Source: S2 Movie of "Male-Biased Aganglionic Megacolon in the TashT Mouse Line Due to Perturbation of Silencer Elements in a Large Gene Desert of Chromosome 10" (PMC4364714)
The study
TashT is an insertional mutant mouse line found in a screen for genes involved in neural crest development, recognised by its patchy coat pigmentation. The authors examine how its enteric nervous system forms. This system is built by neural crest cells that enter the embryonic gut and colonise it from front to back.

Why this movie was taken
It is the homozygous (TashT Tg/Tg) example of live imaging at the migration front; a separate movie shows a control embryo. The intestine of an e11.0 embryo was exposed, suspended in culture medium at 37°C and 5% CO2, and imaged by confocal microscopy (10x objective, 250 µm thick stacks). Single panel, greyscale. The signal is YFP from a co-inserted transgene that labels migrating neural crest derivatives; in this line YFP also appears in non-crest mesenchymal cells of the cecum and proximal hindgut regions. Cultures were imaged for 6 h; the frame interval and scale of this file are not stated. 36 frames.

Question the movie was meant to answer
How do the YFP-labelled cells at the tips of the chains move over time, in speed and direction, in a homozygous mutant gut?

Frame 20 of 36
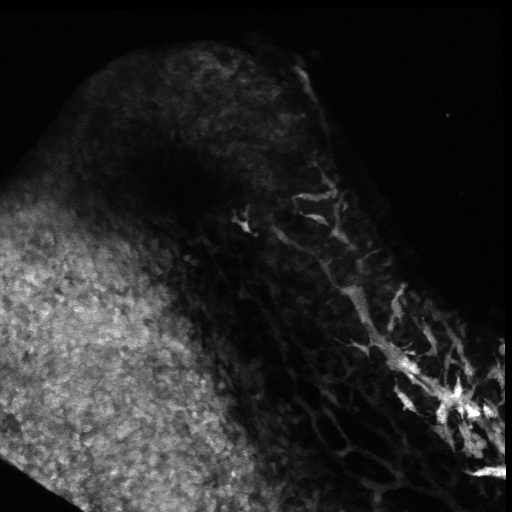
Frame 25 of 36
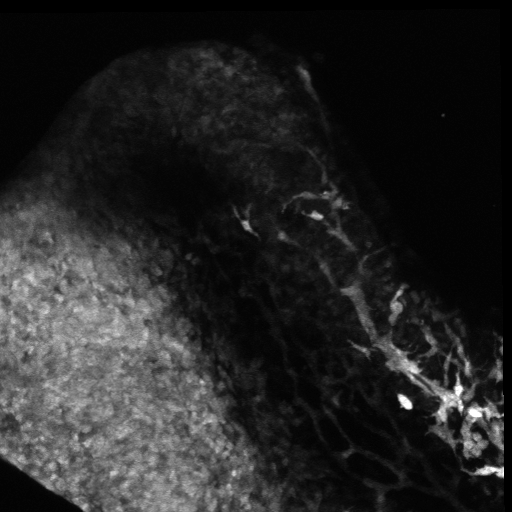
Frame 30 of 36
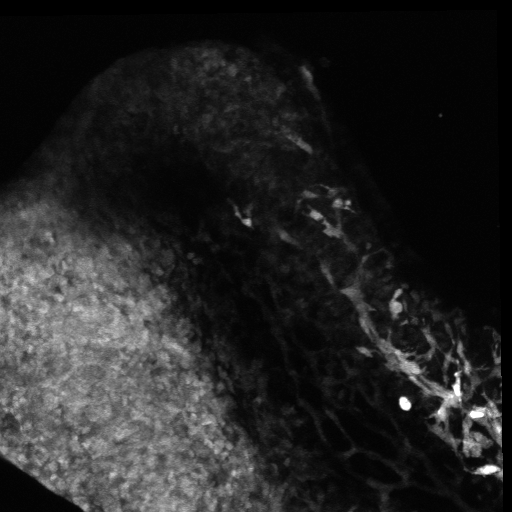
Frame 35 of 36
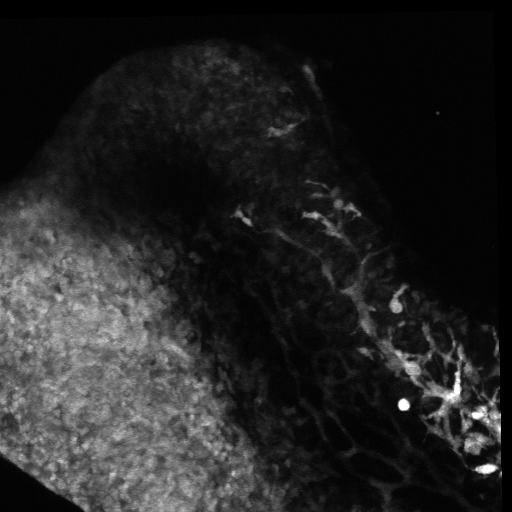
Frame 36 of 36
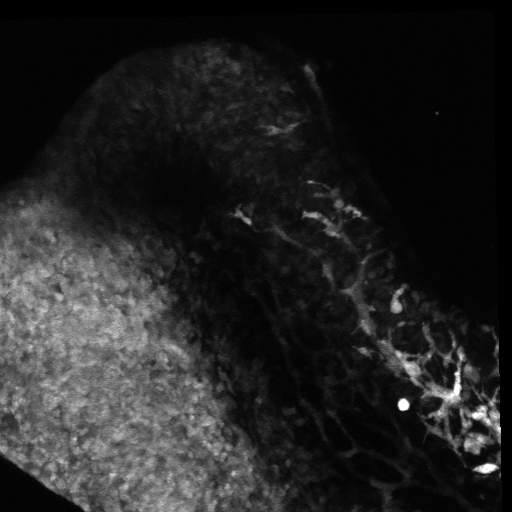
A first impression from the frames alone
A lone leader travels straight while its axis swings. Seen: a forward process forms first, a triangular body slides into it, the tail breaks, and the cell moves on nearly straight although it becomes compact and then re-extends on another axis. Inference: the heading is held by something other than the current protrusion, such as a guide fibre, a gradient or tissue confinement. It shows that the mutation does not abolish persistent migration in every cell. One cell may also be a chance straight run.

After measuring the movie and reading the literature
Escaped gut nerve precursor rounds up, changes axis
In a mutant mouse embryo gut, one nerve-precursor cell pulls away from the front, follows its own leading process along a gently curved path, then slows, rounds up and stretches out on a new axis; it may be dividing, and nothing seen requires a hidden track to hold its course.

Enteric neural crest cells usually advance as chains, but single cells break off briefly at the front. The first reader noticed one such cell in a homozygous TashT gut and argued that something other than its protrusion holds its course. Two limits come first: the movie has no depth, nuclear or matrix label, and it ends three frames after the cell rounds. So neither a guide nor a division can be proved or excluded.

The cell is real, and it is one cell. A thin process reaches ahead, the label slides into it, and a gap opens behind at about frames 25-26. From frame 29 to 36 it moves 39 px with straightness 0.98, unchanged by correction for tissue creep. It becomes compact at frames 32-33 and re-extends on another axis.

The inference is not supported. The authors' track of this same cell (S4 Fig, cyan) is an arc, with straightness near 0.90 by my reading. Before rounding, body axis and heading agree in four of four steps. When the front forks at frame 32, the body follows the left process and heading turns from 140 to about 167 degrees. After rounding, axis and heading do differ in two of two steps with a readable axis, which favours the first reader, but those steps are only about 2 px.

Why does the axis change? Contrast doubles as the cell rounds, then two near-equal lobes appear and spread, which suggests division. I tested this against seven other rounding events picked by eye in the two movies. Three divided clearly, two in the control and one in the mutant. Two stayed round to the end, one re-spread ambiguously and one faded. Similar lobe dips appeared in two events without clear division. The target never shows the clean pair of balls seen in all three clear divisions. I therefore put division at 45% and contraction followed by re-spreading at 40%. Both belong to the same ordinary account: a run led by the front process, then a pause that resets the axis.

The source paper plots the track and reports reduced speed with unaffected directionality, and warns that a tip track may include more than one cell. It shows high proliferation in both genotypes at e12.5. It does not describe this rounding. The nearest paper opened, Young et al. 2014 (PMC4101823), already reports crest cells advancing after rounding for division, and solitary cells that wander as a group. What remains is one case of known behaviour. That one mutant cell moves persistently is consistent with the paper's averages and says nothing about other mutant cells.

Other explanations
1. One undivided cell that contracts and re-spreads: about 40%, also within the committed reading. For: retained front process, branched front, bridged lobes, rounding of only about 2 frames, non-specific lobe dip. Against: contrast doubling and growing lobe spacing.
2. Heading held by an unseen fibre, gradient or confinement independently of the current protrusion: about 10%. For: 0.98 straightness in frames 29-36; body axis and heading differ in the 2 definable steps after rounding. Against: curved full path, front process predicts heading before rounding, heading turns when the front forks, very small late steps, n = 1.
3. A second cell arriving from another depth at f33-34: about 5%. For: no depth resolution; signal rose before f32. Against: no approaching cell seen, position continuous, swath signal falls after f32 (12049 to 9423).
4. Drift or registration artefact: under 2%.

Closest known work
Nearest, opened: PMC4101823 (Young et al. 2014). E12.5 mouse gut: cells 'about to undergo cell division often continued to advance caudally even after rounding up for division' (within thick strands); fronts of chains extend protrusions in many directions; transiently solitary cells are common, and as a group random-walk-like (alpha 1.35 +/- 0.58), slower and more tortuous. What is left as new: one solitary TashT homozygous cell with a straight 7-step stretch and an axis change on rounding. Its run (about 10 frames) is shorter than their 2 h criterion and does not contradict their averages.
PMC9129880 (opened by passages): zebrafish trunk crest leaders mostly divide during migration (86%); other tissue.
PMC4364714 (source, opened): the same track in S4 Fig.
PMC9214262: seen in search only.

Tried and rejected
Drift as the cause (rejected; the first phase correlation in a check was erratic and replaced; a check crashed and was rerun). Segmented velocities in frames 24-28 discarded because the object jumps along the faint process. Lobe metric failed at f36 (front lobe only) and missed control B's two balls at f21 (segmented one ball). An automatic search for compact bright blobs returned 42 and 62 tracks, mostly chain nodes and background, so it gives no rate of division; 7 events were then chosen by eye, which is not an unbiased sample. My first estimate of division (55-60%) was lowered because lobe dips also occur without clear division. Total intensity was not used as evidence. The control leader's late axis change was not counted as a repeat.

